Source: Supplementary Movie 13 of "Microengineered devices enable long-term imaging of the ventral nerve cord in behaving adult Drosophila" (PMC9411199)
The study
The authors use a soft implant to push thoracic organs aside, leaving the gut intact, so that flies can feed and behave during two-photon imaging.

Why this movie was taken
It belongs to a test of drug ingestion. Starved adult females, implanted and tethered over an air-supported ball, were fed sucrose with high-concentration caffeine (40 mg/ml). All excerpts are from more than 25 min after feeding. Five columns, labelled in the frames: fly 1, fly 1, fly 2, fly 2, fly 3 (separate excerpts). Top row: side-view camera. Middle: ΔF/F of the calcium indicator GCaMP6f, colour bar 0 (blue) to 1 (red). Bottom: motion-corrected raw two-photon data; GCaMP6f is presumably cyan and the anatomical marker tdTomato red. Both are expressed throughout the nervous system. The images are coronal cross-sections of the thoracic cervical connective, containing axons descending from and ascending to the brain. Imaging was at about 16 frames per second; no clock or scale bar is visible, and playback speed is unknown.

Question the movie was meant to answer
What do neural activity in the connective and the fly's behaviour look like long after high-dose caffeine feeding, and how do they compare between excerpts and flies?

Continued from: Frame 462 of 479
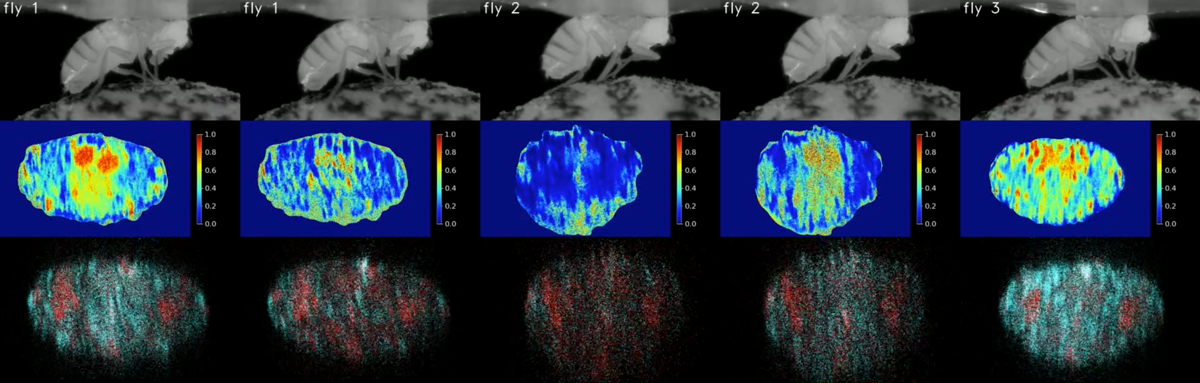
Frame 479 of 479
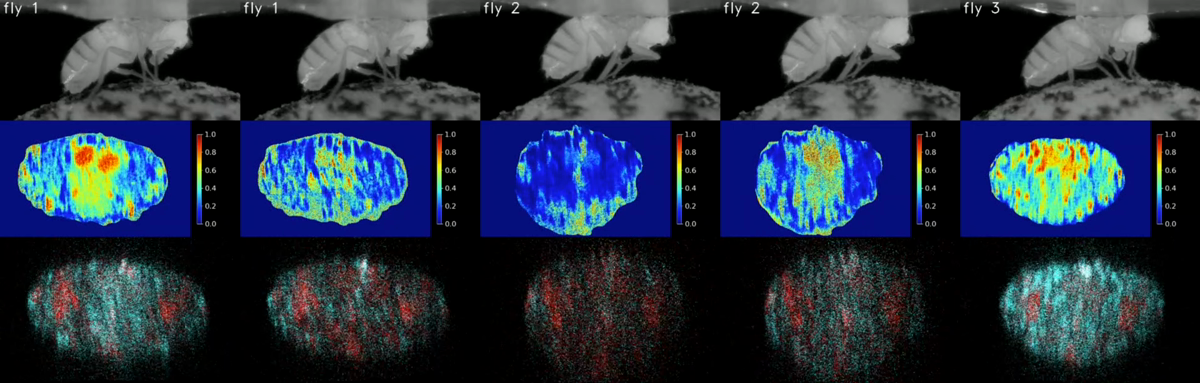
The connective ends the movie still recovering, and little changes in this short interval. Calcium slips slightly further in fly 1's first excerpt, where the core beneath the presumed giant fibres cools a little while the pair stays high in the ΔF/F range; its dorsal midline bundle, dimmed during the wave, brightens slightly, perhaps the first sign that its earlier activity is returning. In fly 2's second excerpt the dorsal midline block softens. Fly 3 keeps its raised dorsal axons almost unchanged, and the other two excerpts have nearly levelled off, though fly 2's first ends on a held image and cannot show further change. The remaining calcium therefore leaves slowly, with no broad new recruitment and no visible stepping.

Across the movie, three mostly standing flies show slow, widespread rises and falls in axonal calcium. That fits a diffuse internal drive or altered calcium handling, probably involving caffeine, but these excerpts cannot separate the two or show when full baseline returns.

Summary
The cervical connective carries descending commands from the brain and ascending reports from the body; GCaMP6f reports calcium in its axons. If each movie frame is one imaging frame, the movie covers about 30 s. More than 25 min after caffeine feeding, all five excerpts show a slow calcium wave. The ΔF/F appears scaled to each axon's own maximum, so it gives timing; strength must be read from raw GCaMP6f. By frame 61, fly 3 has made one foreleg bout that rolls the ball and recruits many axons; fly 1's first excerpt begins rising on one side without clear movement. Dorsolateral axons lead by frames 106–155, then medial and ventral axons follow, while fly 1's dorsal midline bundle loses the calcium it started with. Total calcium peaks near frame 240 in every excerpt, because the excerpts seem to be centred on the wave. It then falls at different rates, leaving the presumed giant fibres or midline raised by frame 358. Recovery is incomplete at frame 479. A diffuse drive, altered axonal calcium handling or spreading depolarisation could produce this.

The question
The movie answers the question partly. Long after feeding, the connective shows large, slow, near-global calcium waves in all three flies, while the flies mostly stand still; fly 3's early leg bout (frames 1–25) and later small foreleg shifts are the main exceptions. Frames 155, 221 and 358 show the rise, peak and decline. The flies share this broad sequence but differ in sidedness, size and recovery: raw GCaMP6f rises about three- to fourfold in fly 1's first excerpt and fly 3, but only about one-and-a-half- to twofold in fly 2 and fly 1's second excerpt. In the companion Supplementary Movie 12, which contains the same wave as fly 1's first excerpt, no such wave appears before, during or right after feeding, and none appears in the sucrose-only or low-caffeine examples (Supplementary Movies 10 and 11). That supports a high-caffeine effect, but these are short examples, and the present excerpts were chosen because they contain waves, so how often waves occur remains unknown.

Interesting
1. The wave spreads slowly through neighbouring axons, and fly 1's active dorsal midline bundle dims as it passes (frames 130–201). This resembles spreading depolarisation, in which extracellular potassium rises and electrical activity ceases. In flies treated with ouabain, potassium surges accompany motionless comas [PMC3236231]; here the flies stay upright and fly 3 still shifts its forelegs, which argues against a complete shutdown. My confidence is low. Potassium electrodes and voltage recordings during a wave would separate it from sustained spiking or calcium-store release; blocking ryanodine receptors would test the latter.

2. The presumed giant fibres rise with the ventral axons but stay high later than almost all others, clearly in fly 1's first excerpt (frames 317–479), where their raw GCaMP6f rises four- to fivefold. Large axons may clear calcium slowly. My confidence in the delay is high, in their identity moderate, and in the cause low. GCaMP6f expressed only in giant fibres, with electrophysiology, would test this.

3. Fly 2's second excerpt releases a probable excreted droplet (visible from about frame 184, detached at about 233), and a small midline bundle brightens abruptly from about frame 228. The bundle may carry abdominal or excretory signals, but chance is possible. My confidence in any link is low. Dyed food and many excretion events aligned to this bundle and to waves, against sucrose controls, would test it.

